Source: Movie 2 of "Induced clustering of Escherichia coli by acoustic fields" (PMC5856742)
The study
The authors hold swimming E. coli in a levitating layer, away from surfaces, using an ultrasonic standing wave (2.1 MHz, 20 Vpp) between two parallel plates about 370 µm apart. They film the cells with the field on and after it is removed.

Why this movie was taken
It belongs to the experiments that start from a cluster already confined at the nodal plane, about 185 µm from the plates, after which the field is switched off. The cells are motile RP437 carrying pZA3R-YFP, in a motility buffer that prevents division. Bright signal is bacteria, presumably YFP fluorescence, although the imaging mode is not stated clearly. Single greyscale panel, viewed through the transparent reflector plate; cells away from the focal plane blur. A printed label marks the field state ("Field on" at the start). Recorded at 30 frames/s; playback speed is not stated and no clock is visible in the frames supplied. Scale bar 100 µm.

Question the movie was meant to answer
What do the confined bacteria do, if anything, when the acoustic field is switched off, and over what time and where in the cluster?

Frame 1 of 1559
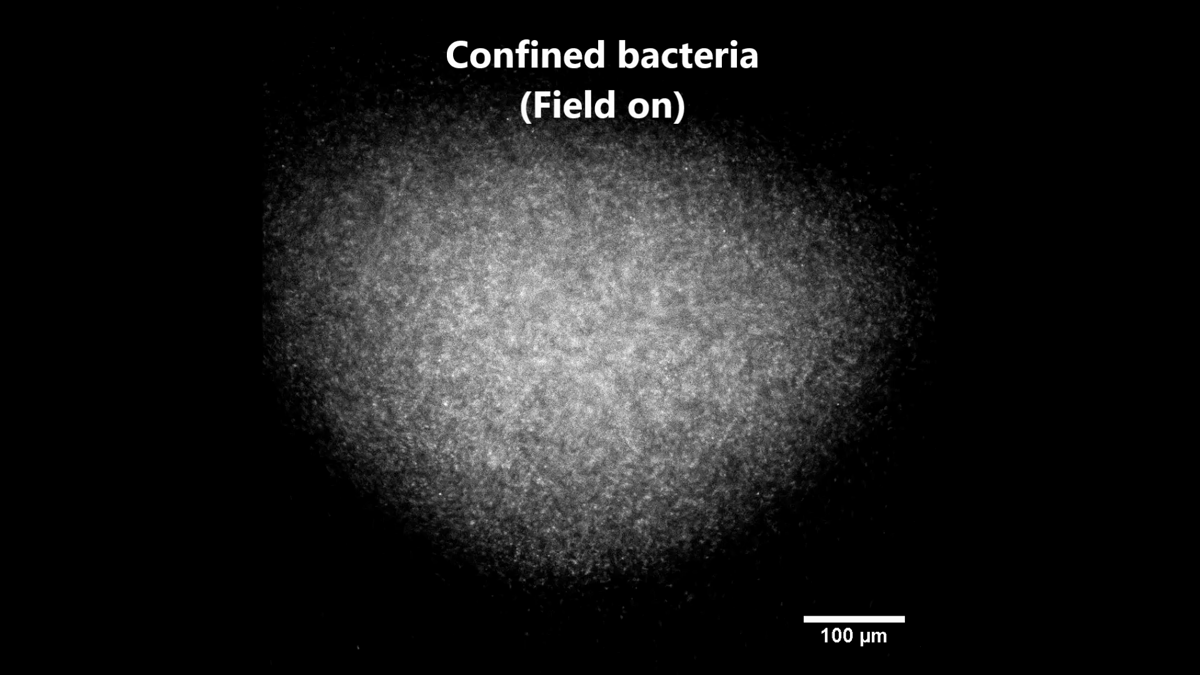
The system is a dense population of *E. coli* RP437, rod-shaped cells about 2 µm long. Each is normally driven by a bundle of rotating flagella in straight runs of roughly 20 µm/s, broken by tumbles that reorient it. In a standing wave, cells slightly denser and less compressible than the buffer are pushed toward the pressure node, here midway between the plates, and weaker lateral forces gather them within that plane. The force on so small a cell is modest, so confinement probably biases where the cells swim without stopping their motors. With division blocked, any later change in local density must come from movement rather than growth.

With the field on, the bacteria form one continuous cluster some 650 µm across. Signal is highest in the interior, where overlapping cells blur into a mottled haze, and falls gradually to a fringe where individual cells resolve and a few lie outside. That graded edge fits loosely held cells, with trapping opposing swimming and diffusion, better than a cemented aggregate, although one frame cannot show motion. I see no clear aligned streams or compact clumps. Switching the field off will test whether the cells simply disperse, stay together, or reorganise collectively.

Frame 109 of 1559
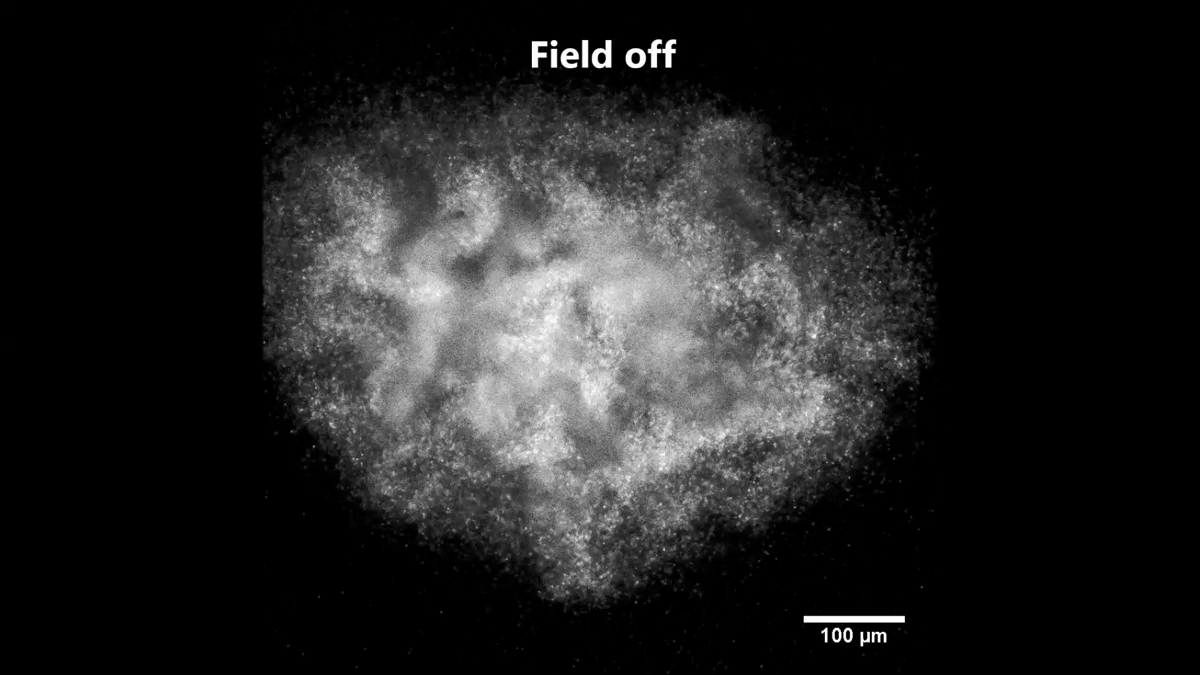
Releasing the trap reorganises the whole population at once, before it disperses. While the field is on, the bacteria hold the same outline and smooth density gradient, yet their fine texture is completely renewed every 0.1 s or so, if playback is real-time. The trapped cells therefore keep moving, and trapping and swimming appear roughly balanced. Within about 9 frames of release the layer breaks into curved, cell-rich bands and tongues separated by depleted patches tens of micrometres wide. Core and rim start together, and the lower and right margins push out by 20–35 µm as blunt protrusions.

Smooth haze beside sharply resolved cells suggests that parts of the core have already moved out of the focal plane, so dark patches need not be empty. Independent run-and-tumble swimming should blur density differences, so this patterning points to coordinated transport. Rear-mounted flagella make *E. coli* a "pusher", and dense *E. coli* suspensions are known to form collective eddies and jets (PMC6877613); that may be happening here, but sinking of the dense layer or residual fluid flow could contribute. If playback is real-time and uncut, the change takes about 0.3 s, and the margin moves at roughly 100 µm/s, too fast for solo swimming at about 20 µm/s.

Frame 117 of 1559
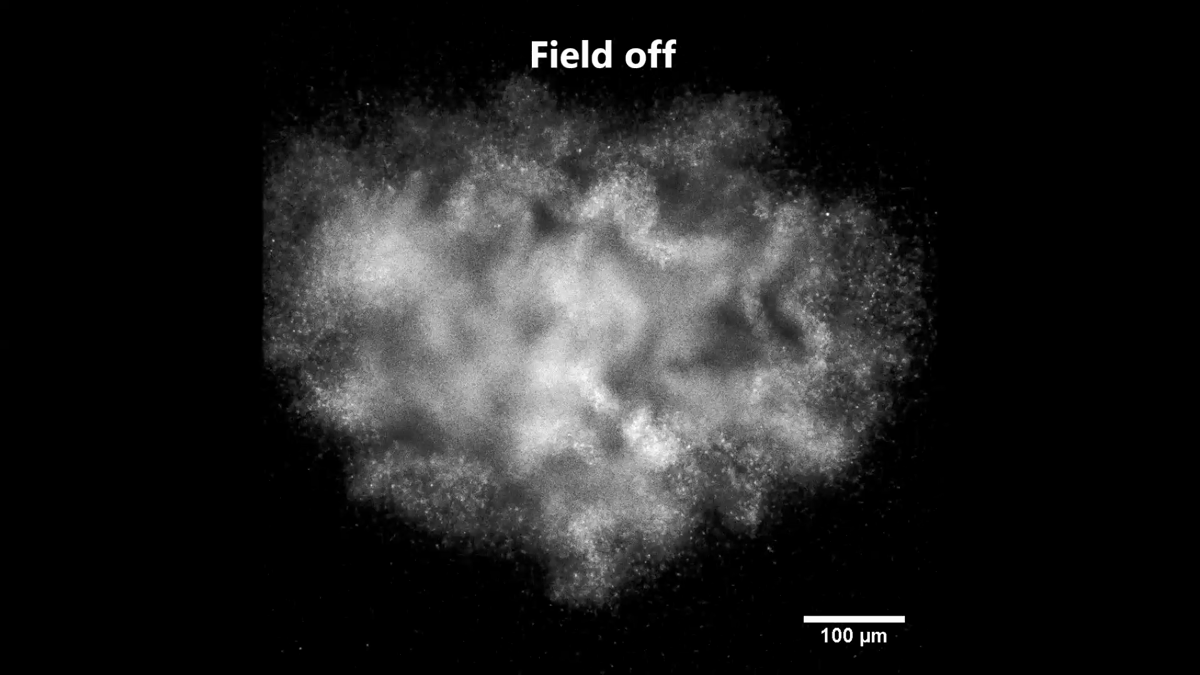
The released layer is now spreading into depth, starting from its densest part. Bands that contained resolvable cells at the core soften into haze while staying bright, so the bacteria are probably still there but above or below the former nodal plane. One central arc shifts sideways by roughly 30 µm while the band beside it dissolves. Around the rim, the lobes that formed at release sharpen: indentations cut deeper between blunt protrusions, so the outline becomes more scalloped although the area it encloses no longer grows. Some peripheral patches stay in focus.

This patchiness argues against simple sinking of a flat sheet, and it strengthens the case for collective flow. In dense pusher suspensions, aligned swimmers are known to drive flows that amplify bends, and without acoustic force to flatten it, this layer may be buckling that way. Residual flow from the switch-off remains possible. The interval is about 0.3 s if playback is real-time, again too fast for solo swimming; sped-up playback would weaken that argument.

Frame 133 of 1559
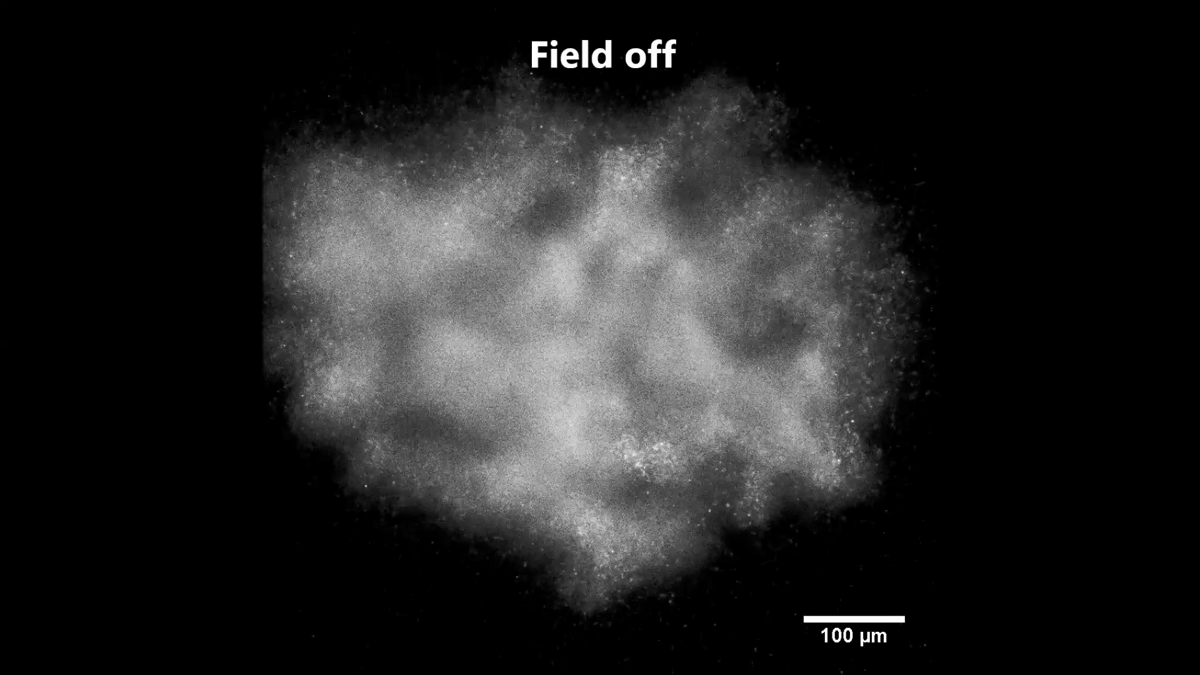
The bacteria keep leaving the former nodal plane, and the instability is now becoming a three-dimensional stirring of the whole population. The sharp bands in the core dissolve into broad haze, and the lower-left rim, where cells could be resolved before, softens later. Yet the cluster's overall footprint barely grows, so most of the visible change is probably transport in depth rather than outward dispersal. One patch near the lower core keeps individually resolved cells while its surroundings blur; it loosens, then shrinks to about 60 µm. The right rim also stays partly resolved.

The patterning began everywhere together, so the core-before-rim order applies only to cells leaving the focal plane. It still fits density-dependent flow, since more swimmers add more to the stirring where they are crowded. Sinking plumes from the dense core could give the same order, and a view along the depth axis cannot separate them. The remaining dark and bright patches look broader, but defocus exaggerates their width, so this is not yet evidence of larger flow structures.

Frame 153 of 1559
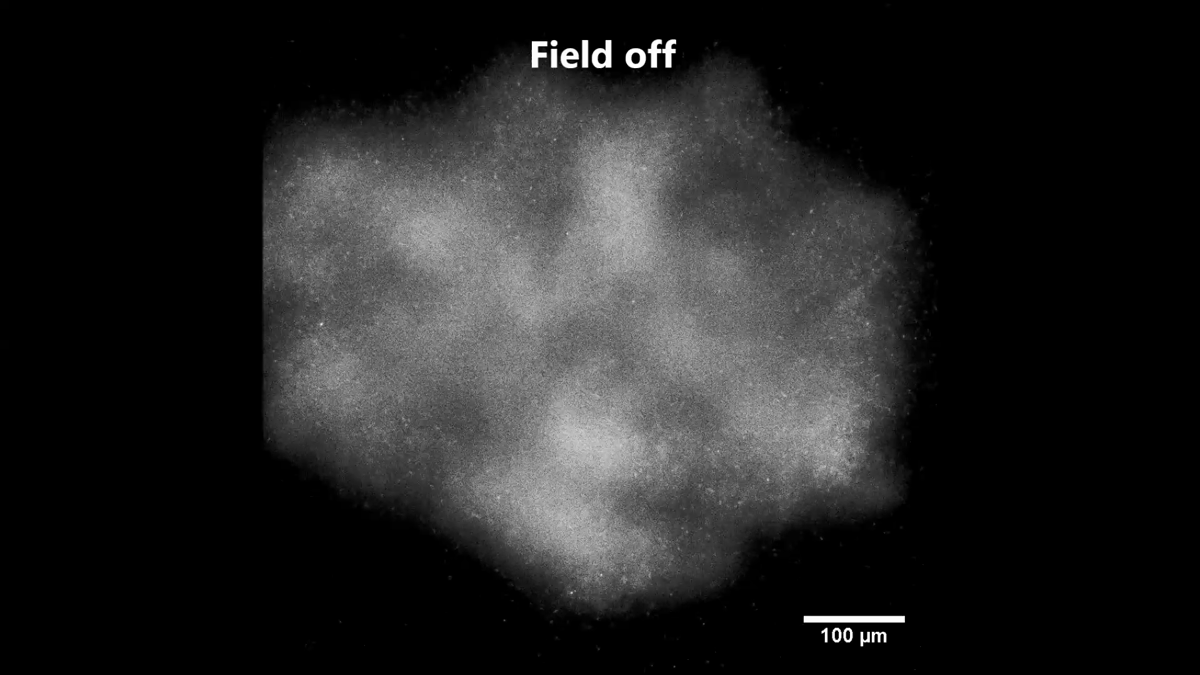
The bacteria are now distributed through depth almost everywhere, and stirring is erasing the remnants of the flat layer. The last clump of resolved cells near the lower core loosens and fades within about 17 frames, and the lower tip follows, leaving only scattered sharp cells across the focal plane and a partly resolved patch at the lower right rim. These cells are probably still close by at other heights, because the haze stays bright.

Mixing looks uneven. The small gaps in the upper core fill in, while a bright mass in the lower core becomes compact and shifts roughly 30 µm. Patches about 100 µm wide remain, so flow may be carrying cells in larger packets, although blur hides finer ones. The footprint, nearly constant before, now widens by tens of micrometres along the lower flanks, rounding the tip and filling indentations, though defocus exaggerates this. Growth confined to some sectors suggests outward flow more than uniform diffusion; active stirring and sinking plumes both remain possible.

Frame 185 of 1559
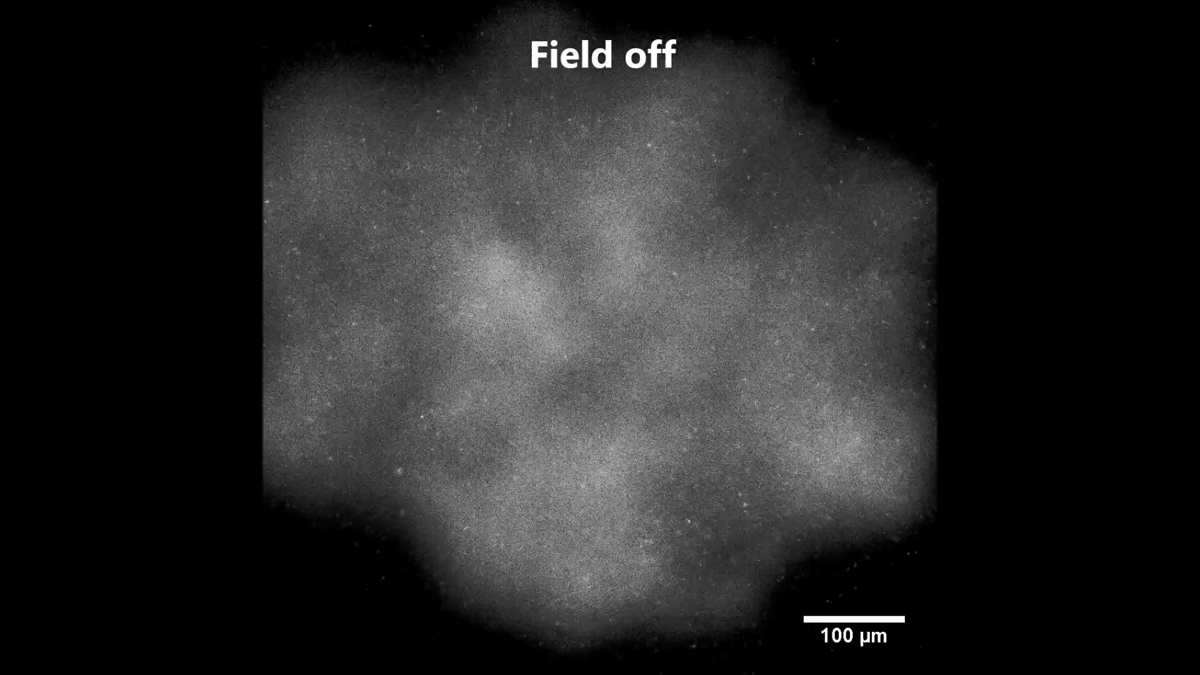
The bacteria are now spreading sideways as well as through depth, so outward transport, earlier limited to the lower flanks, extends around most of the margin. The boundary advances about 30–50 µm on several sides and reaches the right edge of the field. It advances in broad lobes: a notch deepens at lower left between two of them, and the lower-right indentation persists.

Inside, the compact bright mass in the lower core broadens, dims and merges with the lower lobe, while a diagonal streak left of centre draws together into a separate patch that holds its brightness as its surroundings fade. Such unequal fates for neighbouring packets fit recirculating flow better than independent random swimming, which should smooth both boundary and interior. If playback is real-time, the interval is about 1.1 s and the fronts exceed typical solo swimming speed, although defocus inflates their advance. Pusher-driven stirring remains plausible, but a sinking plume spreading sideways could also produce these lobes. The interior dims while the total signal in view stays almost constant, so this is dilution and defocus rather than cell loss.

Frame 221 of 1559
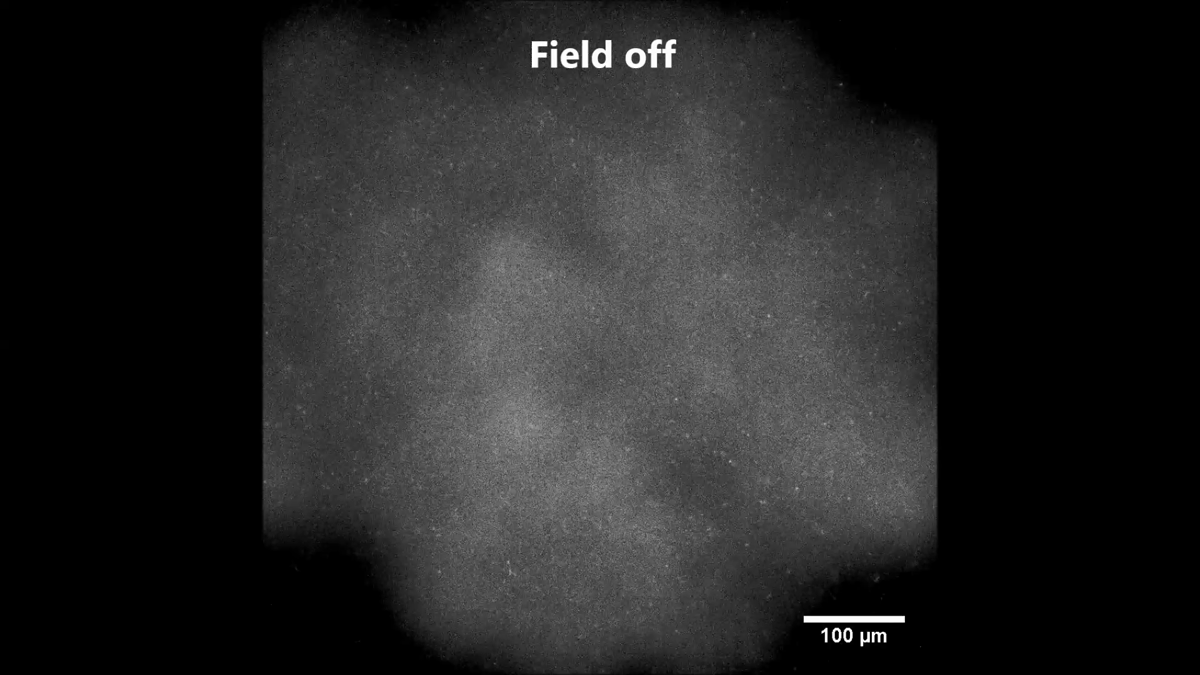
The bacteria are still being carried outward while internal stirring blends the dense packets. The margin advances another 30–45 µm along several flanks, and the population now runs past the left and right limits of the view. Total signal in view, steady until now, falls by about a tenth, so the dimming reflects cells leaving the field as well as dilution and defocus.

Mixing is not just smoothing. The patch left of centre stretches toward the lower lobe, bridging a former gap, and fades except for a compact remnant between them. It survived as a distinct packet for only a second or two. Meanwhile, the depleted patch near the centre fills in as another, roughly 80 µm wide, becomes distinct between the lower core and the right flank. Stretching packets and opening new gaps suggest that flow is still folding the suspension, although contrast is clearly falling.

If playback is real-time, the fronts move at about 25–35 µm/s, only modestly above typical solo swimming, so speed alone no longer separates flow from swimming. Pusher-driven stirring and sinking plumes both remain possible.

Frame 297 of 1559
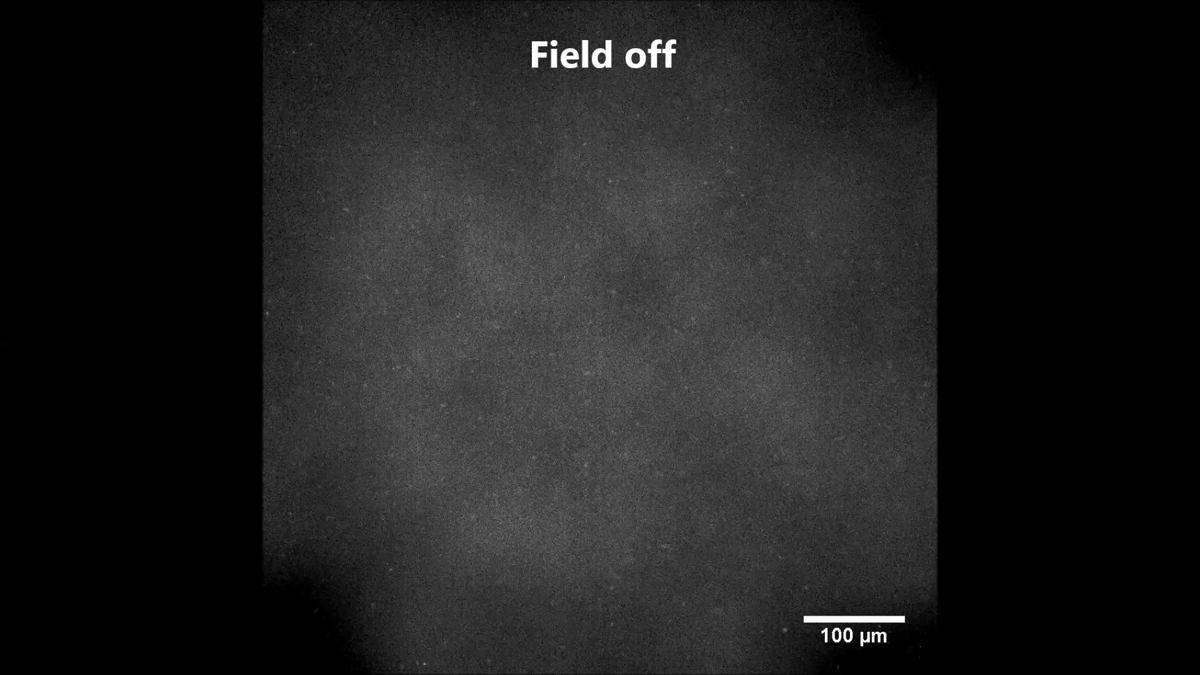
The bacteria are approaching an even spread through the chamber, but flow still carries packets of them. The dense mass in the lower core drifts outward toward the lower lobe by roughly 100 µm, broadening and fading as it goes. The remnant left of centre stays nearly in place and dims. The lower-right gap fills by mid-interval, while a fainter depleted patch opens right of that remnant and persists, so weak folding continues.

At the margin the bacteria advance about 40–50 µm, and the lower-right indentation largely fills. If playback is real-time, that is about 15–20 µm/s, slower than before and within reach of solo swimming, whereas the inner packet's roughly 40 µm/s still suggests transport by flow. Viscosity should damp residual switch-off flow in a 370 µm gap within about a tenth of a second, so something must be sustaining this motion, probably swimming or sinking. Both drives should weaken as the cells dilute, which fits the fading contrast but does not separate them.

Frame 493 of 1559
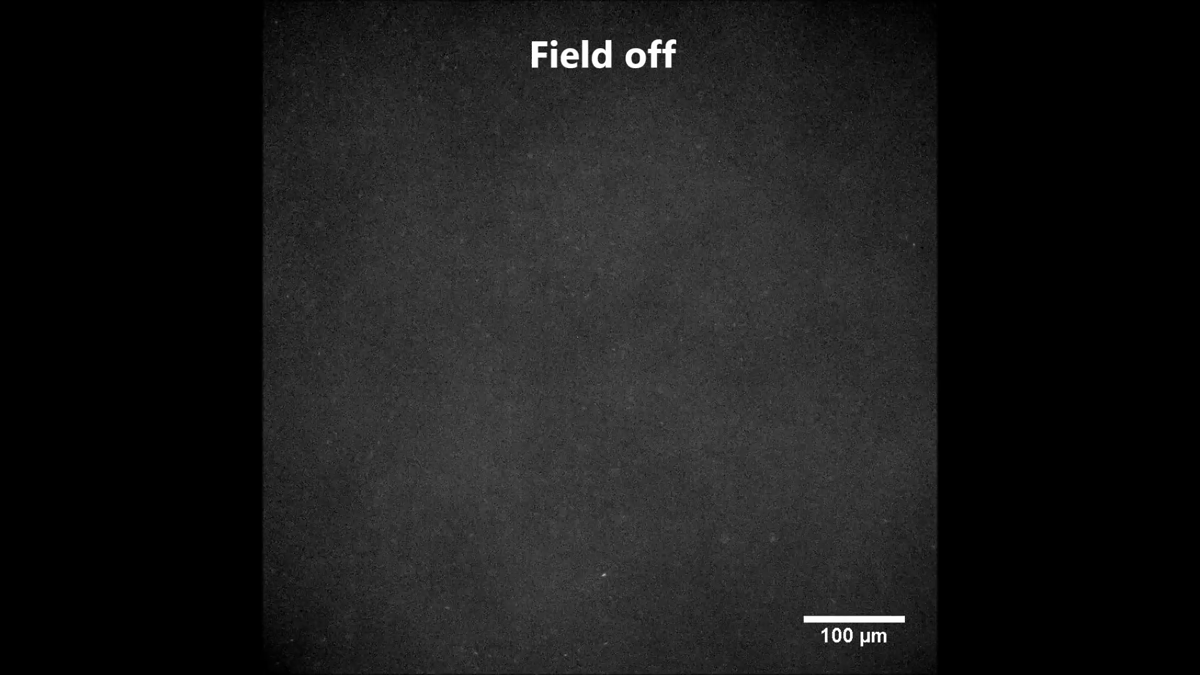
The bacteria are finishing the change from trapped layer to dilute suspension, and the collective motion is dying away. Cells fill the depleted lower-left corner first, and by about frame 428 no sharp cluster boundary remains in view. That front covers very roughly 60–80 µm in some 130 frames, or about 15–20 µm/s if playback is real-time, so ordinary swimming could account for it.

Flow does not stop at once. Dense and depleted patches still shift until around frame 395, when a packet left of centre briefly stands out; it then fades over the next 65 frames, leaving only faint, broad gradients. Run-and-tumble swimming typically spreads *E. coli* at a few hundred µm²/s, enough to blur 100 µm patches within seconds, so independent swimming probably does this final smoothing.

Losing the patterns as density falls fits pusher-driven flow, which theory predicts fades below a threshold concentration, but sinking plumes would also weaken. Scattered sharp cells show that some bacteria still occupy the focal plane.

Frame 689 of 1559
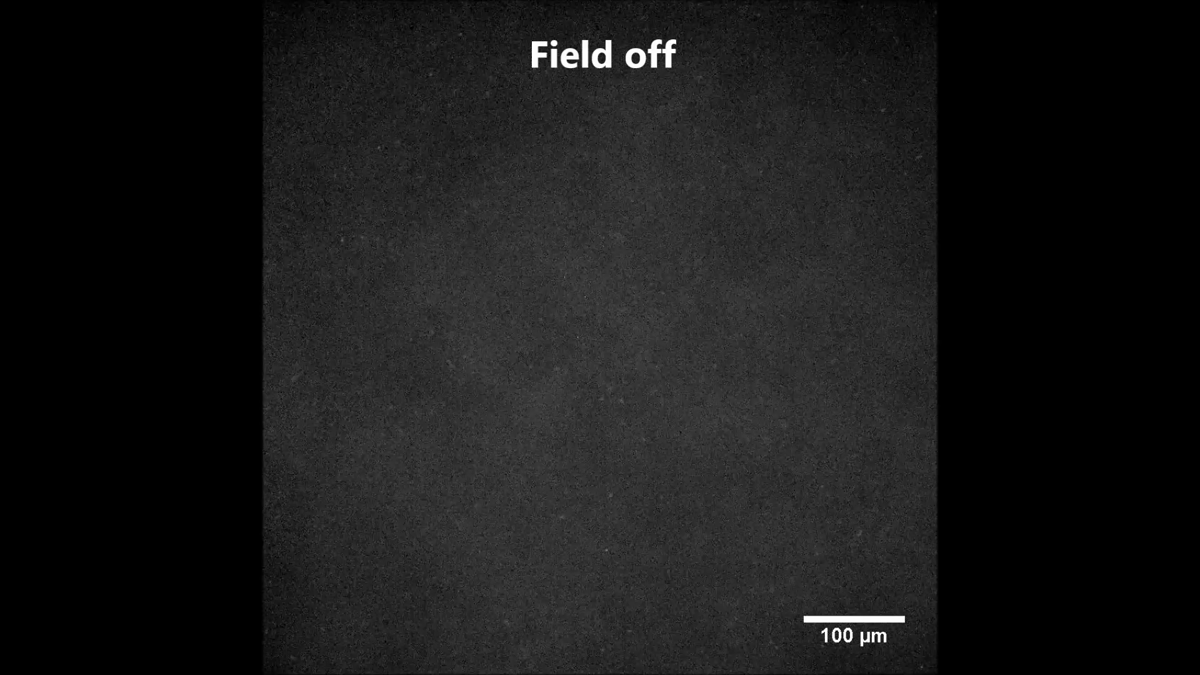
The bacteria remain a dilute suspension, with no sign of regrouping, so clustering appears to have depended on the acoustic trap rather than on lasting adhesion between cells. No bands or compact packets return. The haze dims slightly, probably as cells keep leaving for less crowded regions beyond the view. The few sharp cells are scattered differently each time, as expected if swimmers keep crossing the focal plane, although individuals cannot be followed at this spacing.

Faint gradients hundreds of micrometres wide still shift: the sparser lower-left region extends inward until about frame 558, then its edge becomes less distinct. At this contrast that is only a hint that weak flow outlasts the patterns. Random swimming at a few hundred µm²/s erases 100 µm patches in seconds but needs tens of seconds to minutes for gradients this broad. Their persistence over about 6.5 s, if playback is real-time, is therefore expected and does not separate swimming-driven stirring from sinking.

